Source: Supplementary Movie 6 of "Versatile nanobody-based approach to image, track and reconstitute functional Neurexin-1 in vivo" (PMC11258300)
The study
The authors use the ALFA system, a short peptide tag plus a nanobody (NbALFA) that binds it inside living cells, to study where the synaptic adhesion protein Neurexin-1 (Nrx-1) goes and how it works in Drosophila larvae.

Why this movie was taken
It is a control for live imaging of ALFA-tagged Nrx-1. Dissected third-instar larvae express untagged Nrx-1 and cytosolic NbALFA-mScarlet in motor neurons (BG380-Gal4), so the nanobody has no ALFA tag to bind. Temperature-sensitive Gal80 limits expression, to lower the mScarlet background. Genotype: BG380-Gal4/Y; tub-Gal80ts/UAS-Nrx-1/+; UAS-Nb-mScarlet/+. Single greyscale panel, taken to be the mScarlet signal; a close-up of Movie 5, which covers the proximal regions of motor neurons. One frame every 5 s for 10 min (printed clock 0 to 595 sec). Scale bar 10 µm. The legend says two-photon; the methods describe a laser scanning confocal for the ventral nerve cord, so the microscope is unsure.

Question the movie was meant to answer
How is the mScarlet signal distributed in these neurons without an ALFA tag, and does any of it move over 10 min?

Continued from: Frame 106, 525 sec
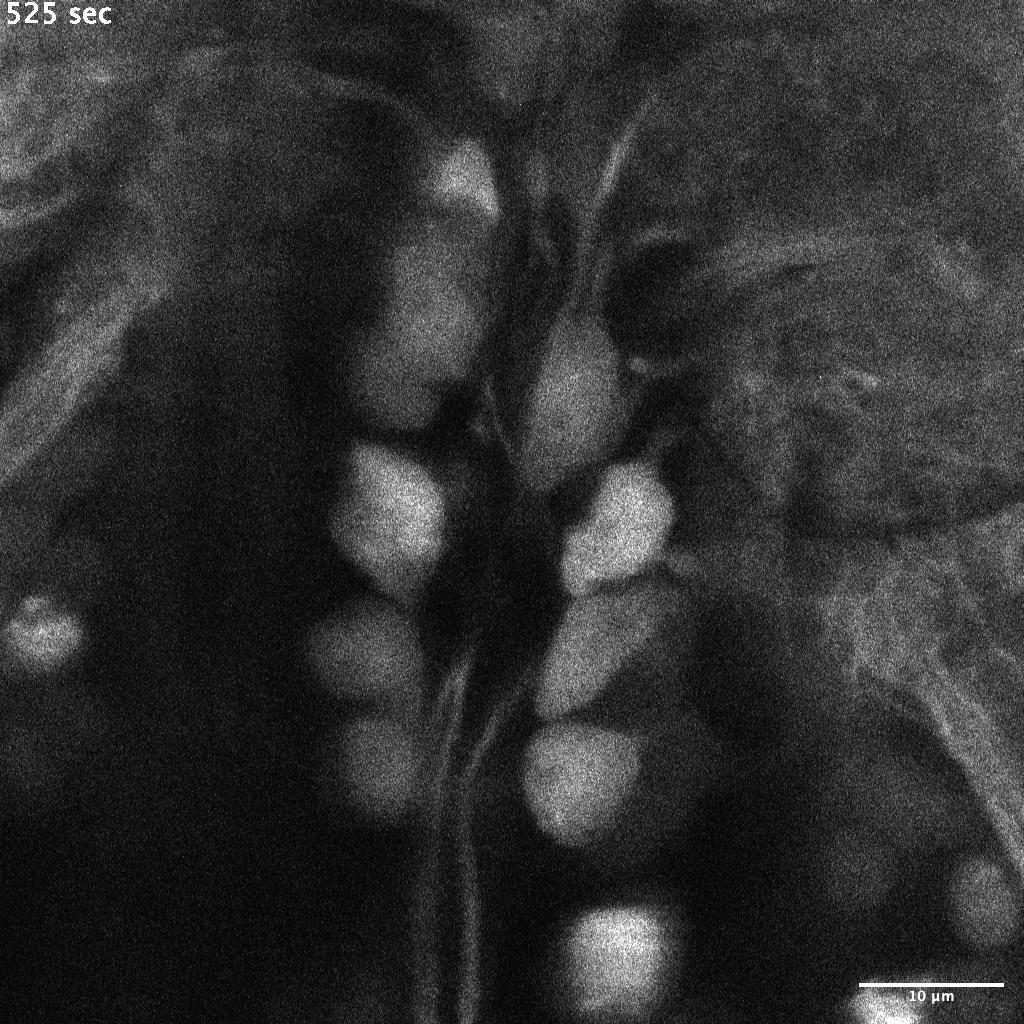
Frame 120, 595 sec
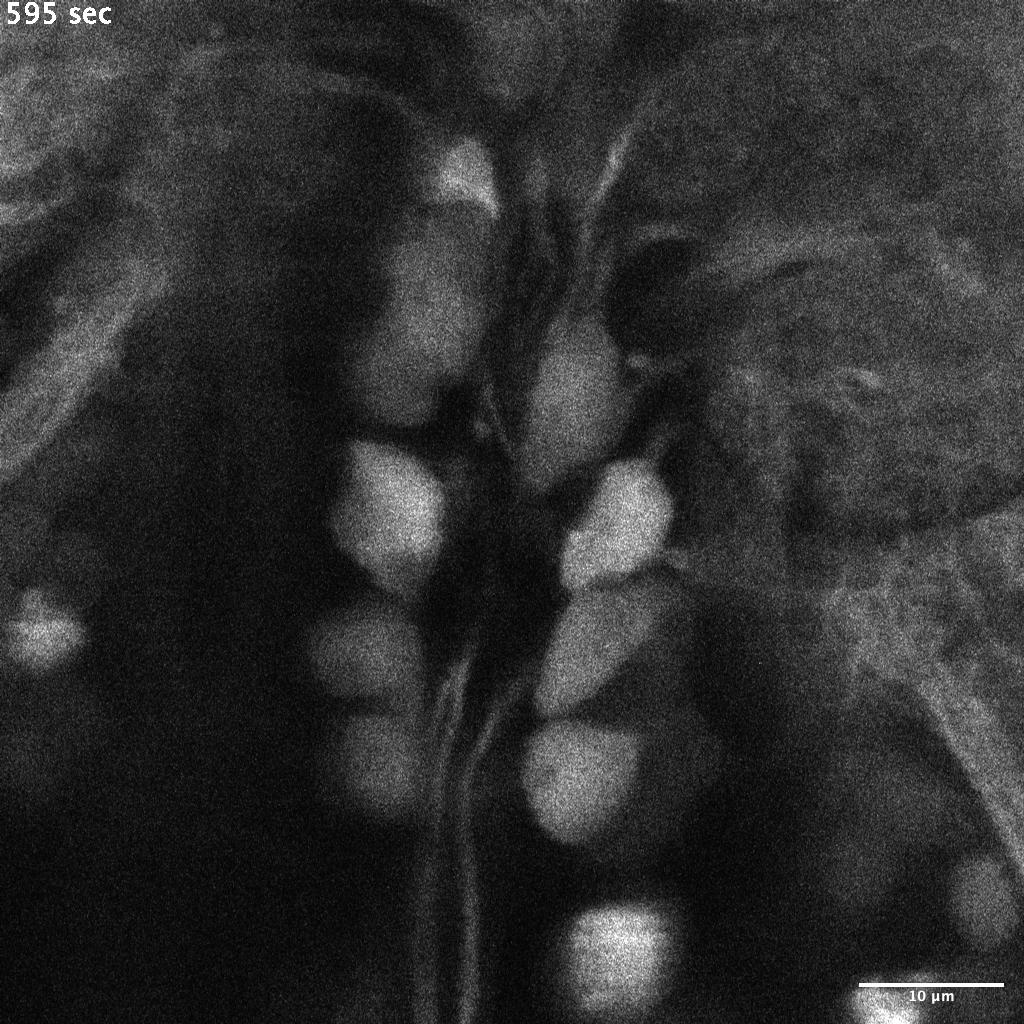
The motor neurons end the recording still holding NbALFA-mScarlet as an unbound pool that fills somata and neurites, and no discrete spot travels along the midline neurites. Soma brightness has not stayed equal: by 595 s the brightest, round and spindle-shaped somata are about 25–30% dimmer than at the start, while the most posterior soma and the far-lateral profile are about 50% brighter. The neuropil is level. These opposite changes fit a drifting focal depth, with bleaching possibly adding to the losses.

The lateral neuropil structure keeps its hook around a reporter-poor centre, and the far-lateral profile keeps its knob. Tissue moves by only about 0.2 µm in this last interval, and the most posterior soma has stopped brightening. The round posterior soma's reporter-poor patch stays near its midline-facing edge, and the brightest soma's edge speck remains as a faint trace.

Over ten minutes, then, the reporter alone is mostly diffuse, with a few stationary irregularities and no visible transport. This does not mean transport has stopped: untagged Nrx-1 could be moving unseen, and fast or dim cargo could escape 5 s sampling in one focal plane.

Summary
These motor neurons make NbALFA-mScarlet on free ribosomes. With no ALFA tag to bind, the protein spreads by diffusion instead of joining the secretory and microtubule traffic that should carry Nrx-1. From 0 to 595 sec it fills somata and neurites smoothly, with no membrane rim or visible transport. A few bright specks stay in place and fade gradually: the brightest soma's edge speck is distinct to about 375 sec and only a faint trace after about 475 sec. The lateral neuropil structure is a compact spot until about 150 sec, gains a bowed limb from about 200 sec and stays hooked around a dim centre to the end, probably a stationary neurite or swelling coming into view at a new depth.

Soma brightness changes in opposite directions. By 595 sec the brightest, round and spindle-shaped somata have lost about 25–30%, the most posterior soma and the far-lateral profile have gained about 50%, and the neuropil is level. Parts of the midline neurites have also dimmed. Because the tissue moved steadily by about 1.6 µm and new structures sharpened as others faded, uneven focal drift explains this better than reporter redistribution, though bleaching may contribute.

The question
Without an ALFA tag, the reporter is mainly diffuse in somata and proximal neurites, with a faint neuropil haze and a few stationary irregularities. Frames at 0, 150 and 300 sec show this best. No discrete reporter moved along the midline or lateral fibres in any interval. The only displacement was of the tissue itself.

The movie answers the distribution question clearly for this field, and the movement question well for bright, slow cargo in focus. In the tagged axons of Movie 1 (a different Gal4 driver), a labelled particle travels at about 0.14 µm/s on average, slow enough to follow at 5 s sampling, and nothing comparable appears in these fibres. The matched tagged close-up, Movie 4, shows many bright puncta crowding most somata, against a few specks here, so specific puncta can be detected with this driver. Fast, dim or out-of-focus cargo cannot be excluded, and this movie does not show whether untagged Nrx-1 is moving.

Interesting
1. Most somata show no clear dark nucleus, so the reporter probably enters nuclei, leaving part of the nanobody pool away from cytoplasmic Nrx-1. Passive entry has no sharp size cutoff, with 40–60 kDa often cited [PMC9437005], so a fusion of about 40 kDa could pass. I am moderately sure, because one bright soma has a rounded lobe about half as bright that could be a nucleus or an overlapping neighbour. A nuclear marker with z-stacks would test it, and a version with a nuclear export signal could show whether background and binding change.

2. Some somata contain stationary specks, and at least three have a small reporter-excluding hollow: the brightest from the start, the round posterior one increasingly through the movie, and one in the anterior chain clearly by 450 sec. The specks could be aggregates or degradative organelles, and the hollows nucleoli or vacuoles. The structures are fairly certain, their identities are not. Lysosomal, late endosomal and nucleolar markers could separate them, as could comparison with neurons lacking Nrx-1 overexpression.

3. The far-lateral profile grows gradually from about 4.4 to 5.7 µm wide and becomes lobed, while the lateral fibre resolves from one strand into several and a bead beside the midline sharpens without moving. Focal drift is likeliest for all three, but slow remodelling of a neurite or swelling is possible. Fast z-stacks with a membrane marker and drift correction would decide.

